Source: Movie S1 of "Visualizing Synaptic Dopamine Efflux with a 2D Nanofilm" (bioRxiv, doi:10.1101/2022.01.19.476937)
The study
The authors grow rat primary midbrain dopamine neurons, co-cultured with cortical neurons, on glass coated with DopaFilm, a layer of carbon-nanotube sensors whose near-infrared fluorescence rises when dopamine binds. They use it to study dopamine release from different parts of the neuron.

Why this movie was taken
It belongs to the first imaging tests, listed as imaging in axons. Neurons carry TH-GFP, which marks putative dopamine neurons, and the red-shifted opsin ChrimsonR. The text ties this movie to optical stimulation (561 nm LED, 5 pulses at 25 Hz); when the pulses come is not given. Single panel, widefield. Green is apparently TH-GFP; the GFP image was recorded before activity imaging, so it is probably a still. The other colours, dark blue at the first and last frames, are presumably the DopaFilm signal (ΔF/F); no colour scale is given. Printed clock 0.00 to 14.19 s, 130 frames, about 0.11 s apart. Scale bar 10 µm.

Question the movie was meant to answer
Does the film's fluorescence change during the recording, and if so, when, where relative to the green processes, and how does any signal behave over time?

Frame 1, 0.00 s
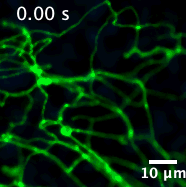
Dopamine axons have spread a branching mesh across a surface that can sense what they release. TH-GFP fills the putative dopaminergic processes: thin fibres that branch, cross and run together in thicker bundles, studded with swellings. The round swelling is under 4 µm across, and the thick bundle's swollen end is about 5 µm long, roughly 10 µm with its tapering neck. These are small for midbrain dopamine cell bodies, so they are more likely big varicosities, branch points or piled-up fibres. Unlabelled cortical axons and dendrites probably fill some of the dark gaps.

In dopamine axons generally, a spike opens voltage-gated calcium channels, and calcium entry triggers fusion of vesicles loaded by VMAT2, at only a subset of varicosities (20–30% in earlier work cited in PMC9937654). Dopamine then diffuses away over micrometres until it is diluted or taken back up by DAT. Here ChrimsonR should let a brief light train depolarise the axons, and the DopaFilm beneath should brighten where dopamine reaches it. The test is whether release comes from discrete sites or all along the arbor, and how fast it clears.

At 0.00 s the system looks at rest. The film signal is faint and patchy. One faint patch lies over the thick bundle beside its junction with a thin ascending branch, but similar patches sit in fibre-free gaps, so it cannot be called release. TH-GFP shows only where release could occur; being probably a still, it cannot report activity.

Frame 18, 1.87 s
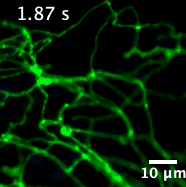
The dopamine axons stay quiet: no release site lights up on the film in these first 1.9 s, so either the light train has not yet arrived or it has released too little to detect. The faint DopaFilm signal sinks over roughly the first 0.9 s, then flickers near the bottom of the display, with weak rebounds around 1.0 and 1.65 s. Because both the dimming and the rebounds span the whole field, including gaps far from any TH-GFP fibre, they are more likely fluctuation of the film's fluorescence or of the ΔF/F baseline than dopamine being released and cleared.

The faint patch over the bundle beside its junction is still there at 0.33 s and gone by about 0.55 s. That could be the tail of a small spontaneous release, but it is barely above a background that fell with it. Neurons like these can fire spontaneously, yet nothing here shows it. The low, unstructured signal gives a baseline for judging any later rise.

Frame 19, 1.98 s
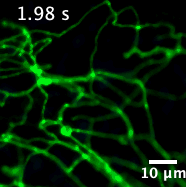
The dopamine axons still show no detectable release in this 0.11 s step. The DopaFilm signal stays near its floor, and its faint patches only rearrange. A weak one in the large fibre-free gap above the thick bundle is replaced by others nearby, and equally weak ones appear beside the bundle's junction with the thin ascending branch and near the round swelling lower down.

Patches that swap places within one frame, as readily in empty gaps as beside TH-GFP fibres, are most likely sensor and camera noise. Dopamine from a varicosity should instead brighten the film around its source and spread outward, and sensor signals of this kind generally outlast a single frame. The patch by the junction would matter only if it grew or persisted. Silence on the film does not prove the axons are electrically silent, since spikes that release too little dopamine would go unseen.

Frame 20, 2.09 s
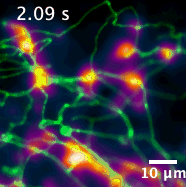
The dopamine axons have very probably just released dopamine at many sites together. Within one 0.11 s frame, DopaFilm jumps from its floor to at least eight discrete hotspots across the arbor. This synchrony fits the light train driving spikes through ChrimsonR, calcium entry and vesicle fusion, though the frames do not mark the pulses. A stray-light flash should not follow the fibres this closely.

Release looks patchy. The film lights up most strongly beside the lower bundle and on the branch rising from the thick bundle's swollen end; then at that end swelling, the bundle's junction, its far bend and two isolated sites above the bundle, and weakly at a small node on the upper loop. The bundle between end swelling and junction, the round swelling and much of the curved fibre below stay weak, so TH-GFP brightness does not predict output. Silent stretches may lack release-ready vesicles, or sit farther from the film.

Halos several micrometres wide probably combine rapid dopamine diffusion with optical blur. The junction hotspot sits where the faint patch lay at 0.00–0.33 s, which makes that patch more interesting but still unproven; the patch at 1.98 s lay about 5 µm away.

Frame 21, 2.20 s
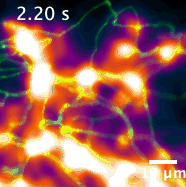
The dopamine axons are probably still releasing, while dopamine already freed spreads between them. A five-pulse train at 25 Hz spans about 0.16 s, so later pulses could fall within this interval. The hotspots seen at 2.09 s keep their positions but swell and mostly clip at the top of the display, hiding their true peaks. That growth in place fits continued output from fixed sites.

New peaks emerge at the left-edge swelling on the lower bundle and, less certainly, near the curved fibre's lower end, suggesting weaker or slower-to-detect sites. The small node on the upper loop roughly doubles on the display without clipping, so it too looks like a weak source. DopaFilm also brightens across fibre-free gaps several micrometres wide, as expected if dopamine diffuses and overlaps between sources, with some blur.

The bundle stretch and round swelling that were weak now sit in raised signal, but spillover and the TH-GFP overlay could explain it. The thin left fibres and the rest of the upper loop stay dim, so release remains uneven. One pocket beside the junction also stays dim, perhaps from sparse sensors or a cell limiting dopamine's access.

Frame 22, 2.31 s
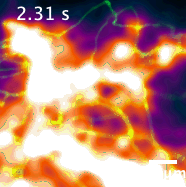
Dopamine is now pooling between release sites faster than it is being cleared. On the thick bundle, the rising branch, end swelling and junction merge into one clipped zone, which fills the roughly 10 µm stretch between end swelling and junction. That stretch may release too, but spillover from both ends could account for it, and clipping hides any separate peak.

A five-pulse train already under way at 2.09 s should end at or before about 2.25 s, so late pulses, lingering vesicle fusion, diffusion or sensor lag could all contribute. Free dopamine can diffuse several micrometres in 0.11 s, consistent with the rise among the thin left fibres and in the large right-hand gap, where fibres are sparse. Stronger sources would also push their blurred edges outward.

The two isolated hotspots above the bundle widen only modestly, their brightest cores growing from about 4 to 5.7 µm across, and they stay separate. That suggests smaller sources without neighbours to sum with. The pocket beside the junction brightens but keeps a dim core, so it senses some dopamine. The upper loop's node has almost stopped rising, while the space inside the loop, still dim, keeps gaining signal.

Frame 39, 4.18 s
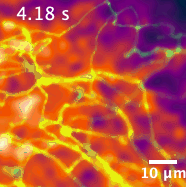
Clearance has now overtaken release, and dopamine is leaving its sources while its wider cloud thins more slowly. The film's overall signal tops out near 2.6 s. The two isolated hotspots lose their clipped peaks by 2.64 s and fade into the background by about 3.5 s, as expected of small sources without neighbours. Regions away from strong sources peak later: the thin left fibres at about 2.75 s, the inside of the upper loop and the right-hand gap on a plateau from about 2.75 to 3.3 s, and the far corner beyond the loop only from about 3.1 s, holding until about 4.0 s and never rising far. This growing delay with distance favours diffusion over blur alone.

As the thick bundle's merged zone fades, two peaks stand out on either side of the junction. The nearer one overlaps the 2.09 s hotspot, but the one beyond the junction was weak then, so it more likely reflects accumulation or retention than a main source.

At 4.18 s DopaFilm remains well above its pre-release floor almost everywhere. Escape into the medium and DAT uptake probably remove dopamine, while slow unbinding from the sensor could prolong the signal. The most persistent patches lie toward the left. One of them, edged by a thin TH-GFP fibre, was almost unlit at 2.09 s and filled only afterwards, so it probably gathered dopamine from elsewhere or from that fibre.

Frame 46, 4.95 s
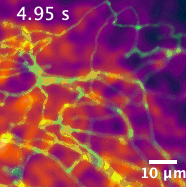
The dopamine axons are not visibly releasing again, and clearance continues: DopaFilm dims gradually almost everywhere, with no new hotspot that grows or lasts. The sparse-fibre region toward the upper loop and right-hand gap is now the dimmest, though still clearly above its pre-release floor. It has lost a smaller share of its own peak than the strong sources have, so it is low because it received less dopamine rather than because it cleared first. The left arbor stays brightest.

Starting amount is not the whole story, however. The thick bundle's end swelling, an early strong source, now appears to overlie film dimmer than the bundle just beyond the junction. Local DAT uptake, diffusion under cells or sensor density could differ there, although the overlay makes film under a bright swelling hard to read, and film just beside it is still raised. The fibres' stronger TH-GFP appearance reflects the fading overlay.

The left patch sinks in place, which favours trapped dopamine over sustained release nearby, without excluding an earlier burst. The left-edge swelling remains brightest. Nearly 3 s after onset, this lingering signal outlasts free diffusion over a few micrometres, so a large shared pool, hindered escape or slow sensor unbinding probably sustains it.

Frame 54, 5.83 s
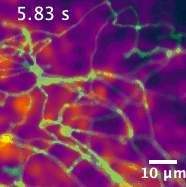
The shared dopamine pool is breaking up into separate islands. DopaFilm dims across the left arbor's gaps, most clearly after about 5.5 s, while the left patch holds its level until about 5.6 s and the left-edge swelling until 5.83 s, so both stand out more.

One small patch goes against the trend. Film about 3 µm wide beside the thin fibre below the thick bundle's junction, at the edge of the pocket that stayed dim during the burst, brightens at about 5.2 s and stays up to 5.83 s while its surroundings fade. Lasting some 0.7 s, it outlives a single-frame flicker, yet it does not spread and is far weaker than the main hotspots. Dopamine seeping into the pocket, a very small local release or sensor noise could explain it; none is shown.

Freely diffusing dopamine should smooth such islands within a second or so. Their survival 3.7 s after onset therefore weakens the shared-pool explanation and favours local causes: hindered escape beneath cells, slower sensor unbinding, denser responsive sensors or low continuing release. The lower bundle, among the strongest early sources, has faded further than the left-edge swelling, so initial output alone does not set persistence.

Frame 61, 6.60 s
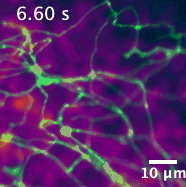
Dopamine is still being cleared, and even the lingering islands are now giving way, with no renewed burst. DopaFilm dims across most of the field: gaps around the round swelling lose roughly a quarter to a third of their display level. The upper loop region is the dimmest but remains above its pre-release floor.

The left-edge swelling, brightest at 5.83 s, loses its peak by about 6.05 s, and the film just below it then fades too. This weakens the idea that continuing release sustains it; escape of retained dopamine or slow sensor unbinding fits better. The patch below the junction that had brightened against the trend also fades, and by 6.60 s it barely exceeds its surroundings. The left patch declines more gradually and is now the broadest remaining island. Smaller remnants persist at the sharp fibre bend near the round swelling and on the thick bundle just beyond its junction, so clearance remains locally uneven.

The brightest areas lose most, as expected if removal scales with remaining dopamine. A uniform baseline drift, like that suspected early on, could contribute but would not by itself produce this pattern.

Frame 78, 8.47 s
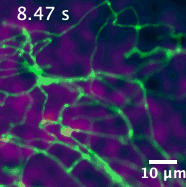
Clearance continues, and the last dopamine islands are flattening into a broad, patchy residue, with no release site visibly firing again. The left patch, the broadest island at 6.60 s, fades in a fairly quick step between about 6.8 and 7.3 s and then levels off, still brighter than its surroundings. The display's colour steps may sharpen that drop, so it says little about whether trapped dopamine escaped or sensors unbound.

The sharp fibre bend dips near 7.15 s, brightens again by about 7.8 s, dips and recovers once more by 8.4 s. With no outward spread, this looks like fluctuation on a falling signal. The bend is now among the most persistent spots, perhaps because dopamine or responsive sensors are locally retained there.

The upper loop and right-hand gap are the lowest regions, but both are still above the dark level they had before release, and film beside the thick bundle's end swelling is no lower than the rest of the arbor. About 6.4 s after onset, a shallow excess therefore covers the whole field, with most of it across the left and centre.

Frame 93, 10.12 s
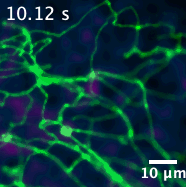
Most of the dopamine signal has gone about 8 s after onset, leaving a low field-wide excess, a few weak residues and no clear second release. DopaFilm dims across nearly the whole field, particularly between about 9.0 and 9.9 s. Even the gaps around the upper loop and thick bundle stay visibly above their pre-release level, so recovery is not complete. DAT uptake and escape into the medium could produce such a fall, though baseline drift may contribute to so broad a change.

The sharp bend, previously among the most persistent spots, loses its peak by about 9.0 s. The film beside the thin fibre below the bundle's junction now stands out together with the left patch and left-edge swelling: it brightens slightly near 9.6 s, then narrows toward that fibre without spreading. It lies about 5 µm from the junction hotspot of the burst, so it is not simply that source lingering. Retained dopamine, weak local release or unusually responsive sensors could explain it.

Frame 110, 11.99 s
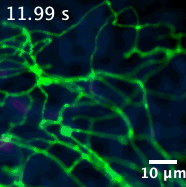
The dopamine signal keeps shrinking about 10 s after onset, and no site visibly fires in a burst again. DopaFilm's excess over fibre-free gaps becomes shallow and fairly even, but almost nowhere does the film return to its dark pre-release level. Because this last fall is field-wide, baseline drift could account for part of it, and could equally be why the floor now sits higher.

Among the thin left fibres, the film brightens weakly between about 10.3 and 11.2 s and is dim again by 11.4 s. It does not spread and is little stronger than other fluctuations, so a small spontaneous release is possible but not shown.

What survives is a few small residues in fixed places: beside the left-edge swelling, which is the strongest, in the left patch, near the sharp bend, below the thick bundle's junction and against the descending right-hand fibre. The last of these weakens around 10.6 to 11.1 s and recovers by 11.3 to 11.55 s without spreading. Noise alone should not keep favouring the same sites, which points to retained dopamine, slowly unbinding sensors or unusually responsive film. These places are no longer those that released most strongly at 2.09 s, so initial output does not predict them.

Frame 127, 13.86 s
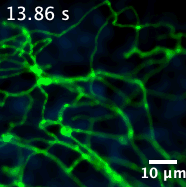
The axons' burst has mostly cleared nearly 12 s after onset, and no second burst is evident, but the film has not quite returned to rest. The whole field takes one more small step down between about 12.1 and 12.5 s. Residues at the left-edge swelling, left patch, sharp bend and right-hand fibre dim with it and then persist, still brighter than their surroundings, so the step may be baseline drift as much as dopamine leaving.

The film below the thick bundle's junction brightens from about 12.6 to 13.2 s, but is dimmer again by 13.53 s without spreading. Its outer edge had also flickered before release and brightened at about 5.2–5.8 s. That part of the film was dimmer than its surroundings during the burst, which argues against simply over-responsive sensors; noise or a tiny spontaneous event cannot be excluded.

Before release most fibre-free film lay at the bottom of the display; now only about a tenth does. The response is therefore largely but not fully reversed in this recording: it rose within a few tenths of a second and fell over roughly 10 s. That decay reflects clearance, sensor kinetics and possible baseline drift together, not DAT uptake alone.

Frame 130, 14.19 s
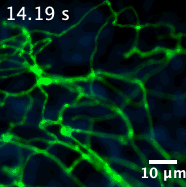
The dopamine axons end the recording quiet, about 12 s after their single burst, with no visible second burst. DopaFilm is low but keeps a faint excess over its pre-release level nearly everywhere except the far corner beyond the upper loop.

This residue has a stable pattern. From one frame to the next the same places stay brighter: below the bundle's junction, the left patch, the left-edge swelling and against the descending right-hand fibre, much as they did around 10 s. Before release, by contrast, the still fainter patches largely reshuffled. Retained dopamine, slowly recovering or locally responsive film, or an uneven baseline drift could all hold such a pattern; random noise would not. The strongest early source, beside the lower bundle, now lies below its surroundings, so the residue does not mark where most dopamine was released.

Overall, the film reports one synchronous, spatially uneven release, spread between sources, then slow and nearly complete recovery. Blocking DAT or calcium entry, or omitting the light, would be needed to separate uptake from sensor kinetics and confirm that ChrimsonR drove the burst.

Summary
Dopamine axons release transmitter at scattered sites when spikes admit calcium and vesicles fuse; the dopamine then diffuses and is diluted or taken back up by DAT. TH-GFP marks the putative dopaminergic fibres, and DopaFilm beneath them reports dopamine. Until 1.98 s the arbor showed no clear release, only a faint, fluctuating film signal. At 2.09 s at least eight sites lit up within one 0.11 s frame, consistent with ChrimsonR-driven spikes. By 2.20–2.31 s hotspots had grown, clipped the display and begun to merge, as continued release, diffusion and sensor lag might produce. The signal topped out near 2.6 s. Strong sources then faded while regions farther away peaked later: the thin left fibres at about 2.75 s, the right-hand gap by about 3.3 s and the far corner after about 3.1 s, suggesting dopamine spread to them. By 4.95 s the signal was broad and patchy; by 10.12 s a low field-wide excess with weak residues remained, and at 14.19 s the film was low but not fully back to its pre-release level. No second burst was evident.

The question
Yes: DopaFilm fluorescence changes clearly, once. It is low at 0.00 and 1.98 s, rises at 2.09 s, intensifies through about 2.6 s and returns most of the way to baseline by about 12–14 s. Early hotspots follow TH-GFP fibres but favour particular stretches, swellings and branch regions (2.20 s); later signal covers fibre-free gaps (4.95 s), then shrinks to residues (10.12 s) that no longer match the strongest sources. The movie answers when, where and how the signal behaves clearly. It answers the cause only partly: pulse timing is unmarked and no control is shown here. In the study's other axon movies, many-site bursts appear before TTX, while only scattered single-site events, lasting about 1–3 s, were found with spikes blocked in the part examined. That fits a spike-driven burst but does not identify its trigger. Clipping hides peak sizes, and blur limits assignment to single varicosities. The decay mixes clearance, sensor kinetics and possible drift.

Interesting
1. Where most dopamine is released does not decide where signal lasts longest. Film near strong early sources stays brighter than the rest to about 8 s, but by 12 s the relation is gone, and the strongest site, beside the lower bundle, ends below its surroundings. The left patch, almost unlit at 2.09 s, becomes one of the longest-lasting islands. Dense local DAT, trapping beneath cells or uneven sensor recovery could explain it. Observation fairly sure, cause uncertain. Test: block DAT, and apply uniform dopamine puffs to map local sensor recovery.

2. TH-GFP brightness predicts release poorly. The bright round swelling gives less than the bundles nearby. It may hold few release-ready vesicles or lie farther from the film. Moderately sure. Test: stain afterwards for VMAT2, bassoon and RIM, and measure height above the film.

3. The film below the bundle's junction behaves oddly. Its outer edge flickers before release, is dim during the burst, then brightens alone at about 5.2–5.8 s and again at about 12.6–13.2 s; the part beside the thin fibre stands out from 10.12 s to the end. This may be dopamine entering or held in a restricted pocket, tiny spontaneous release, or noise. Low confidence. Test: record longer with tetrodotoxin or without calcium, then calibrate with dopamine after removing cells.

